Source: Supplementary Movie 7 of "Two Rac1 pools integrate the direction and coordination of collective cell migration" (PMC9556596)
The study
Border cells move as a small cluster through the Drosophila egg chamber. The authors image live, dissected egg chambers and test how Rac1, related GTPases and the guidance receptors PVR and EGFR affect actin and migration.

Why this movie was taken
To compare actin flows across whole clusters when receptor signalling is inhibited by dominant-negative (DN) receptors. Three panels, left to right: PVR-DN, EGFR-DN, and both together; there is no control panel. These are computed maps, not raw fluorescence: particle image velocimetry (PIV) of LifeAct-GFP, which labels F-actin, at one central plane. Arrows give local flow direction; colour gives flow magnitude, from blue (0) to red (5), units not printed (the paper gives flow speed in µm per min). Uniform dark blue around each cluster is masked background. The paper distinguishes protrusions from cables at the cluster edge, but neither is marked here. Printed clock 0 to 200 s; 21 frames, about 10 s apart. No scale bar.

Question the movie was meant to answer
Where, in what direction and how strongly does actin flow in clusters with one or both receptors inhibited, and do the three conditions differ?

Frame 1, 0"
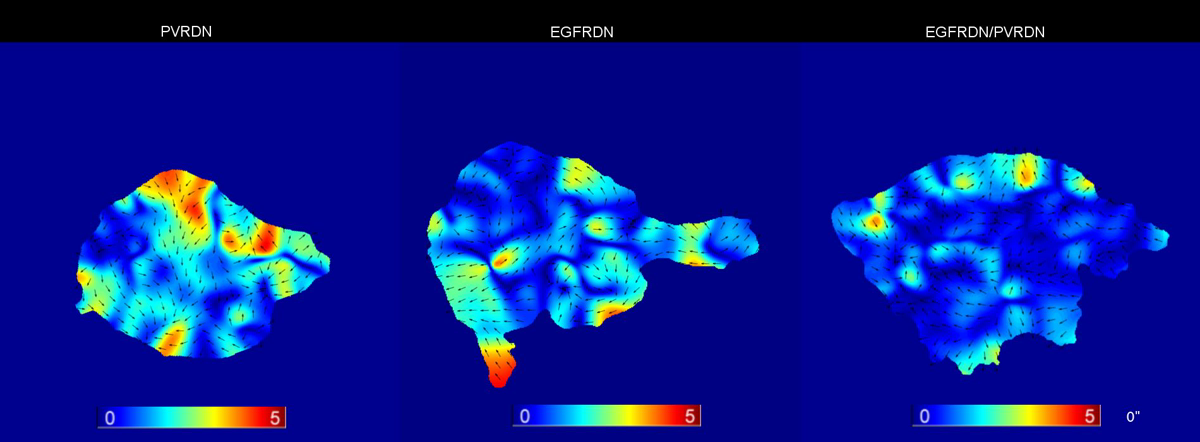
Border cells travel as a cluster, typically six to eight motile cells around two non-motile polar cells, squeezing between nurse cells toward the oocyte. From other work, PVR and EGFR read oocyte-derived ligands and act through Rac1 to favour branched actin and a leading protrusion, while actomyosin cables at the cluster edge contract and help hold the group together. Dominant-negative receptors blunt that guidance input, so the experiment asks which actin movements persist without one or both.

At the start, F-actin is moving in all three clusters, but in local patches rather than one cluster-wide stream. The PVR-DN cluster has several fast domains along its margin and near its tapered end, with moderate flow through much of its interior. The EGFR-DN cluster extends two projections: actin is fastest in the short one, where it appears to run back toward the cell bodies, and moderate in the long one. In the double-inhibited cluster the interior is mostly slow, and faster spots sit mainly near the edge, some directed outward and one inward, so its cells are probably not pulling together. With one cluster each and no control, this is only a starting impression, and whole-cell movement could contribute to the measured flow.

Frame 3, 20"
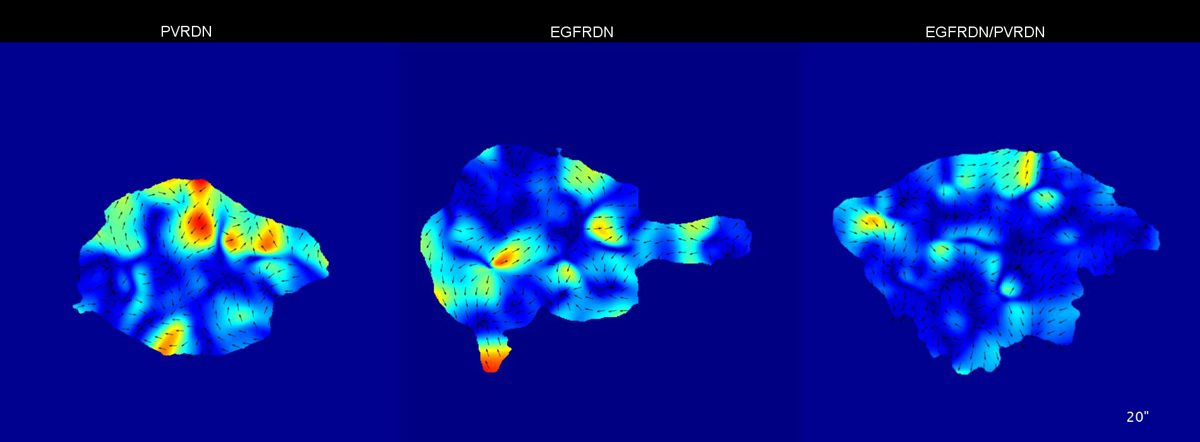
The EGFR-DN cluster is withdrawing its short projection: the projection shortens steadily over these 20 s while its F-actin keeps flowing fast from the tip toward the cell bodies. Actomyosin contraction may be pulling it in, but the flow could simply be the whole projection moving. Flow at its base slows, so the pull is not carried deep into the cluster. The long projection keeps nearly its full length, and actin near its tip slows.

In the PVR-DN cluster, the margin opposite its lower fast spot flattens inward, matching the inward actin flow there. That fast domain narrows and much of the interior slows, while the spots near the tapered end and the opposite edge persist.

The double-inhibited cluster stays mostly slow. Its outward and inward edge spots persist, but another edge spot fades and flow at the lower edge weakens. Actin activity thus seems to be held in local sites lasting tens of seconds, still without a shared direction.

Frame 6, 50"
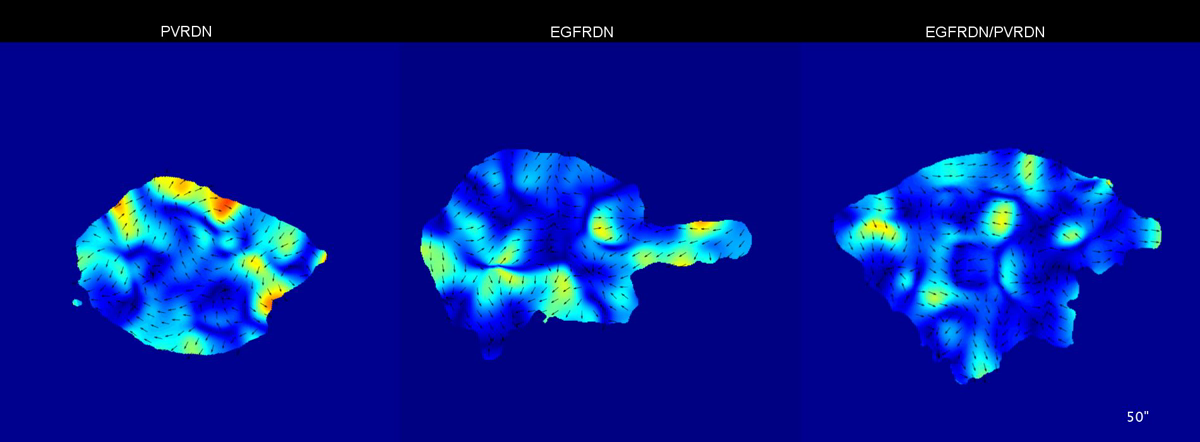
The EGFR-DN cluster's short projection stops withdrawing about half-way. F-actin stays fast at its tip until 30", slows by 40" and is almost still by 50", when a stub of roughly half the starting length remains, so fast flow and fast retraction end together. The long projection keeps its length while actin in it speeds up, mostly running back toward the cell bodies. Tip assembly could be balancing that rearward flow, though lateral movement could also contribute.

In the PVR-DN cluster, fast flow shifts along the margin: one edge domain, flowing outward and along the edge, peaks at 40" and then weakens as others strengthen on the same side and beside the tapered end. The lower domain and the deeper fast spot fade. This suggests brief, local contraction or protrusion, not one stable front.

The double-inhibited cluster is no longer active mainly at its edge. Three interior spots strengthen gradually, with different flow directions, while its outward edge spot weakens. Actin along the upper margin runs toward the side projection, and flow at that projection's tip turns outward. In this cluster actin is mobile but poorly aligned overall; junctional remodelling or cell shifting might drive the interior flow.

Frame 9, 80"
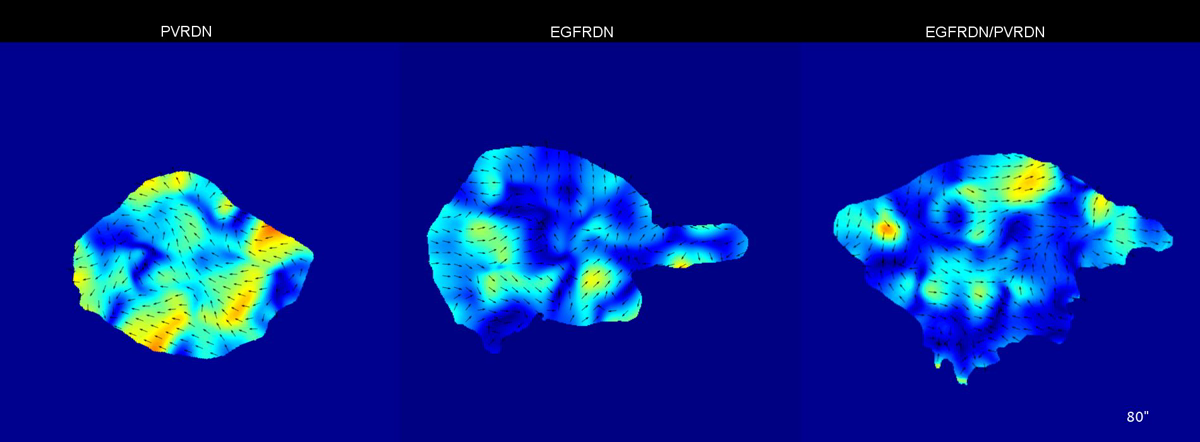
The EGFR-DN cluster's body shifts toward its long projection. Between 60" and 80" its rear margin moves inward, with F-actin behind it flowing toward the projection, and the opposite shoulder moves forward. The projection's tip drops back only slightly as its actin slows. This could be rear contraction or pulling on an anchored projection, and whole-cell movement probably adds to the flow. The stub of the short projection, static until 70", starts to shrink again with little actin flow inside it, so the body may be absorbing it.

The PVR-DN cluster rounds up as its flow lines up. Its tapered end shortens steadily and the margin beside it dents where flow peaked at 60". Fast flow, previously mostly marginal, broadens into the interior and lower side, and by 80" nearly all of it runs away from the tapered end. The cluster's area does not shrink, so this looks more like a tapered end being pulled back, or cells shifting together, than contraction of the whole group.

The double-inhibited cluster also becomes more ordered. The opposing central spots fade, and from 60" about four-fifths of the flow has a component toward the side projection, fastest along the upper side. The projection lengthens, mostly from 70", though partly by regaining length it lost at the start. The lower side stays slow and draws in, leaving thin spikes. Cells with both receptors blunted can apparently still share a flow direction, unless residual signalling supplies it.

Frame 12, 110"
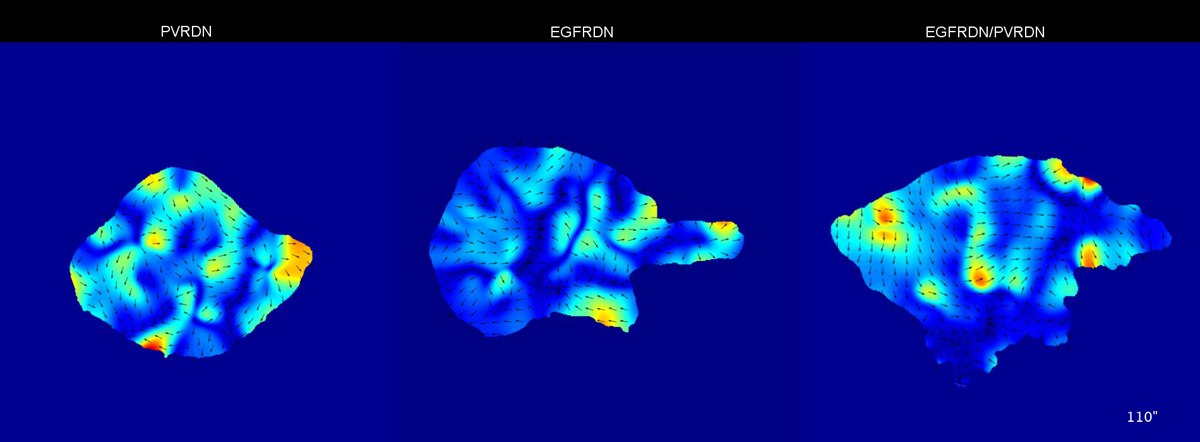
The EGFR-DN cluster's forward shift stalls: its rear margin stops advancing as the F-actin flow behind it weakens. Its lower front shoulder instead turns active. Actin there ran toward the projection at 80", but now streams back and inward, peaking at 100" while the shoulder's front edge barely retreats. That resembles retrograde flow more than whole-cell movement. In the long projection, flow near the tip turns outward from 90" and speeds up by 110", though the tip does not advance and the middle stays slow. Actin at its base also moves outward and the adjoining margin bulges slightly. The stub of the short projection is now almost absorbed.

The PVR-DN cluster loses its shared flow: the stream away from the tapered end weakens at 90" and breaks into small interior patches by 100". The tapered end goes quiet, then its actin restarts in the opposite direction, running fast outward to the tip, which stops shortening. The lower edge spot persists.

The double-inhibited cluster keeps its shared direction, with about four-fifths of the flow still toward the side with the projection and turning gradually downward, although the upper stream slows by 110" and the projection stops lengthening. Fast spots appear on both sides of its base, the upper directed inward and the lower outward, and a central spot strengthens. Coordinated flow thus lasts about 50" here without extending the projection further.

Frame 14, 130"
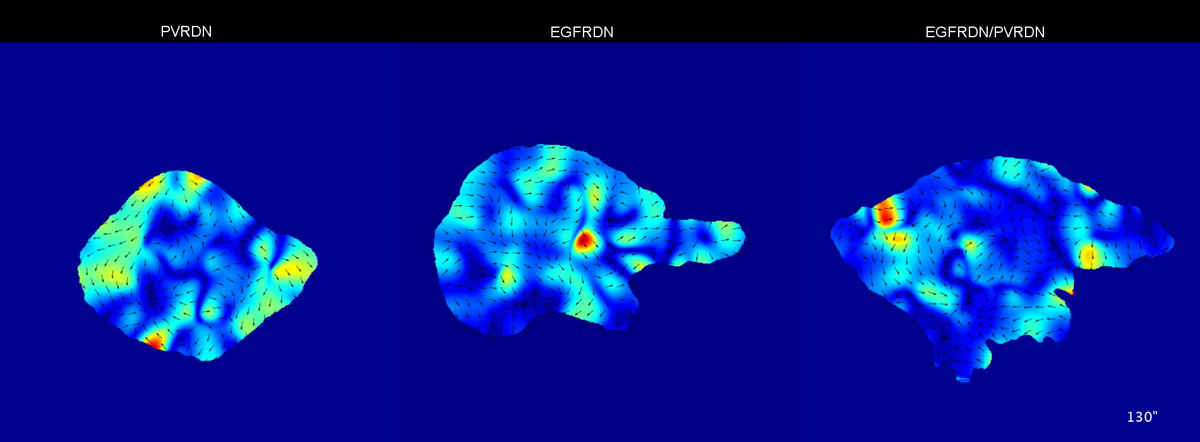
The EGFR-DN cluster's body resumes a slow creep toward its long projection. Its rear margin and upper shoulder move forward while F-actin in the rear body flows the same way, so the exposed projection shortens slightly with its tip nearly stationary. Actin in the distal part still runs outward to the tip, which fits an anchored tip better than a retracting one. The lower shoulder's inward flow weakens and its corner rounds off, while a spot deep in the body strengthens steadily, perhaps a contractile focus or a junction being remodelled.

In the PVR-DN cluster, outward flow in the tapered end continues and its tip regains a little length by 120", while interior flow subsides. Actin activity then broadens along the side opposite the tapered end, running mostly along that margin as it draws inward, as a contracting edge cable might. The lower edge spot persists, making it the most durable site here.

The double-inhibited cluster loses its shared direction by 130", as its central spot fades and the flow toward the projection weakens. Inward flow above the projection's base peaks at 120", then subsides as the bump there smooths away, suggesting local contraction. The formerly slow lower lobe now carries inward flow with little margin retreat, as in retrograde flow; the projection does not lengthen.

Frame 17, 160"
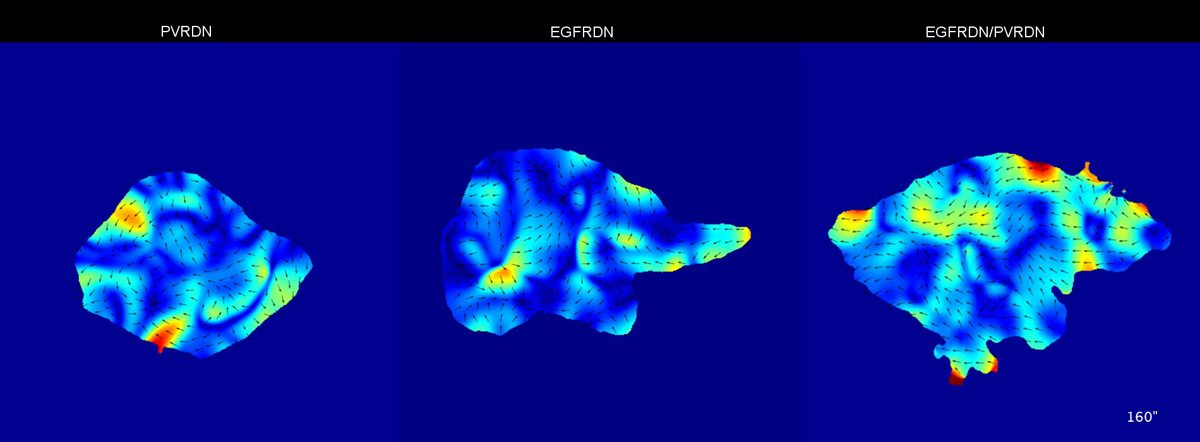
The double-inhibited cluster reverses its flow. By 140" most F-actin has turned away from the side projection, and at 150–160" about nine-tenths of it runs toward the opposite end, in the fastest and most widespread phase so far. The stream starts inside the projection itself and runs through the upper interior; at the far end it points outward. The projection does not lengthen or visibly retract. Short spikes appear on the upper margin, where actin runs largely along the edge, and the lower lobe grows ragged tips, so these could be new protrusions or retraction fibres. With both receptors blunted, the cells can probably still move actin together, but without holding one direction; a shift of the whole group could add to it.

The EGFR-DN cluster's deep focus fades steadily while the rear-body one strengthens, so neither is a fixed contractile centre. Actin in the long projection nearly stalls at 140–150", then streams back toward the cell bodies by 160", fastest at the tip, although the tip holds or advances slightly. Rearward flow without retraction fits retrograde flow fed by assembly at the tip.

In the PVR-DN cluster, activity narrows to one upper margin site, strongest at 140–150" and flowing along the edge, while the tapered end quiets. The lower edge spot persists and spreads inward, with a tiny spike at its edge by 160".

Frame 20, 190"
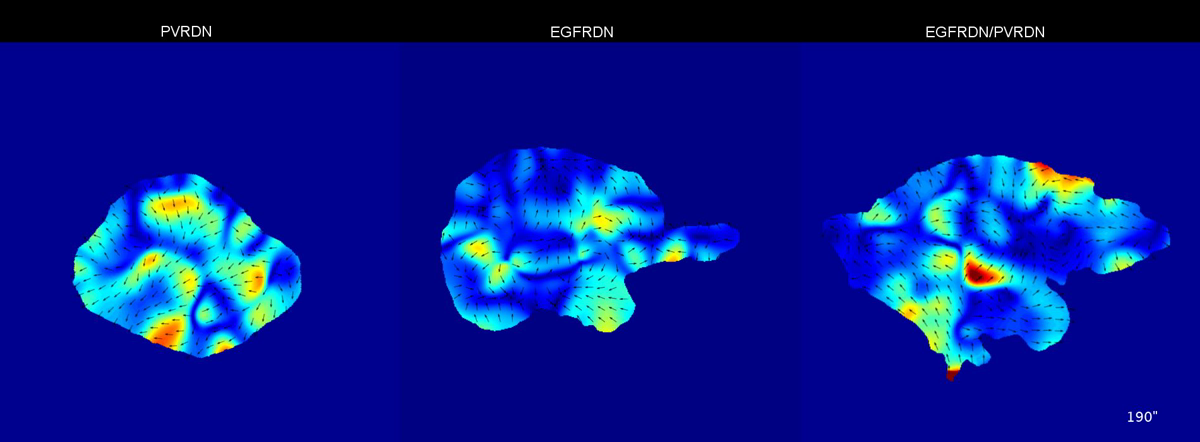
The EGFR-DN cluster's rearward flow in its long projection peaks at 170", then dies away: the tip drops back by 180–190" and distal F-actin is almost still by 190", while the lower side of the base stays fast until 180", then weakens. Rearward flow is no longer matched at the tip, so the projection shortens slightly. At 170–180" actin in the middle of the body streams toward the upper shoulder, which bulges outward beside the base, with a notch beneath. Inward flow in the lower shoulder returns with little edge retreat, probably retrograde flow. Behind it, actin diverges from the persistent rear-body site, which argues against a simple contractile focus; cells shifting apart or local assembly could explain it.

The double-inhibited cluster's stream away from the side projection continues at 170", when the opposite end pushes out slightly, and fades by 190" as directions diverge. Most upper-margin spikes are gone by 170", so they were short-lived. One upper-edge site persists, flowing back and inward, and a central spot intensifies, but the side projection does not lengthen.

The PVR-DN cluster's activity spreads again, through its interior and upper side, with most flow once more directed away from the tapered end and downward. The tapered end blunts, mostly after 180", suggesting it is again being pulled in. The lower edge site endures; its tiny spike does not.

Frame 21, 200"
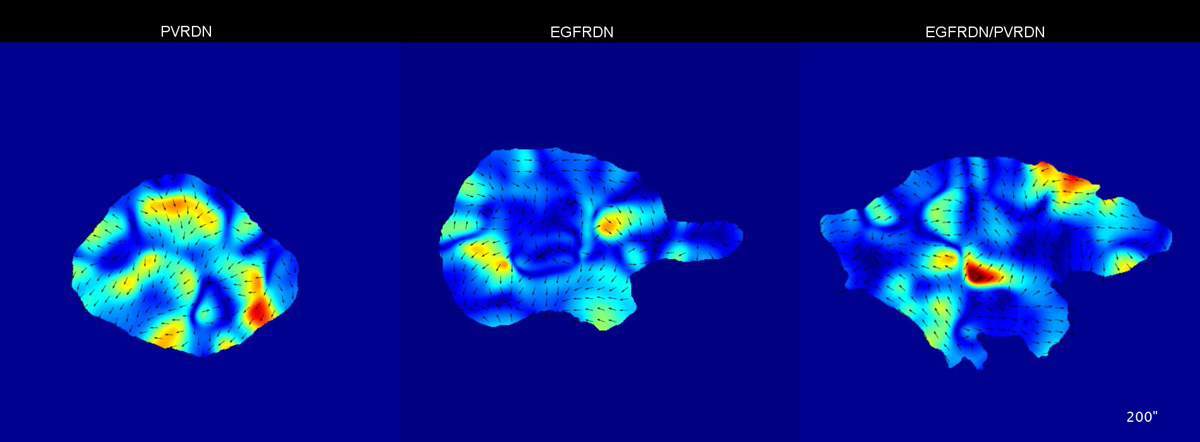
The EGFR-DN cluster ends with actin moving apart within its body. F-actin at the focus near the projection base speeds up and flows toward the projection, while the rear-body site strengthens and flows rearward. The interior between them slows and partly reverses, as might happen if neighbouring cells shift independently. Inward flow from the lower shoulder now continues along the lower body. The long projection's tip recovers only slightly as its base slows, so this is not convincing renewed extension.

In the PVR-DN cluster, the enduring lower edge site weakens while a site nearer the blunted end intensifies and the margin there draws in slightly, consistent with local contraction. The double-inhibited cluster withdraws its lower spike, and the adjacent lobe slows; its central and upper-edge sites persist without lengthening the side projection.

All three clusters retain vigorous but patchy actin flow. They differ in pattern, but one cluster each and no control cannot establish receptor-specific effects.

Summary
Border cells migrate as a cohesive cluster. In other work, PVR and EGFR guide them through Rac (PMC6718686), and protrusive branched actin is balanced against contractile edge cables. With either or both receptors inhibited, F-actin here kept moving, in fast patches that mostly changed within tens of seconds, but several times a whole cluster's flow also lined up and then turned.

The EGFR-DN cluster withdrew about half of its short projection by 40–50", with fast flow toward the cell bodies; the remaining stub was nearly gone by 110". Its body shifted toward its long projection at 60–80" and crept again by 130". That projection persisted, about a quarter shorter, while its flow ran rearward, then outward near the tip (90–130"), then rearward again (160–180"). By 200" actin was moving apart within the body.

The PVR-DN cluster's flow ran away from its tapered end at 70–90" and again late, as that end shortened and blunted; between these, at 100–130", actin there ran outward and the tip regained a little length. One lower edge site lasted through most of the movie.

The double-inhibited cluster began mostly slow and unaligned. Most of its flow pointed toward the side projection at 60–120", broke up by 130", and reversed to run toward the opposite end at 150–170", its fastest phase. At 200" its strongest flow was central.

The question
The movie answers this partly. It shows where flow occurs: at edges, in projections and in interiors, in all three clusters. Direction is often mixed, but PVR-DN (70–90") and the double (60–120", 150–170") each had phases with most flow in one general direction; none kept it. Fast spots reach the upper scale while much of each interior stays slower (0", 110", 200"). Averaged over the cluster, speeds on the printed scale were about 1.3–2.0 in PVR-DN, 1.0–1.4 in EGFR-DN and 0.9–1.6 in the double. A wild-type cluster in another movie of the study, on the same scale, ran at about 0.8–1.6, so no loss of flow strength is evident. One cluster each, no control in this movie and unmarked protrusions or cables prevent attributing differences to the receptors. Cell movement may also contribute to measured flow.

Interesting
1. One EGFR-DN projection lost half its length in about 40" and was nearly gone by 110", while another lasted 200" and kept its tip almost in place even when its actin ran rearward at 160". The survivor may be anchored by adhesion, perhaps E-cadherin to nurse cells, with assembly at the tip replacing what flows back. I am moderately sure of the difference, unsure of the cause. Image E-cadherin with LifeAct, then sever each projection and measure recoil.

2. The PVR-DN lower edge site stayed active for most of the movie while neighbouring sites came and went, and its actin ran along the margin in nearly the same direction throughout. That favours a contractile edge cable over a repeatedly used protrusion, though a sliding cell edge could look similar. Persistence and direction are fairly clear, identity uncertain. Image myosin II with a membrane marker, and inhibit Rho kinase.

3. The double-inhibited cluster reversed its flow within about 30" (from 120" to 150"), ending with about nine-tenths of it directed away from the side projection it had earlier favoured. The projection's tip hardly moved, and the far end pushed out slightly by 170–180". Cells may still couple mechanically but lack a guidance bias to hold one direction; residual signalling, a shift of the whole cluster or tissue drift are alternatives. I am confident of the reversal, not of its cause. Record Rac and Rho biosensors with a nurse-cell marker for drift, for longer, in many clusters with controls.

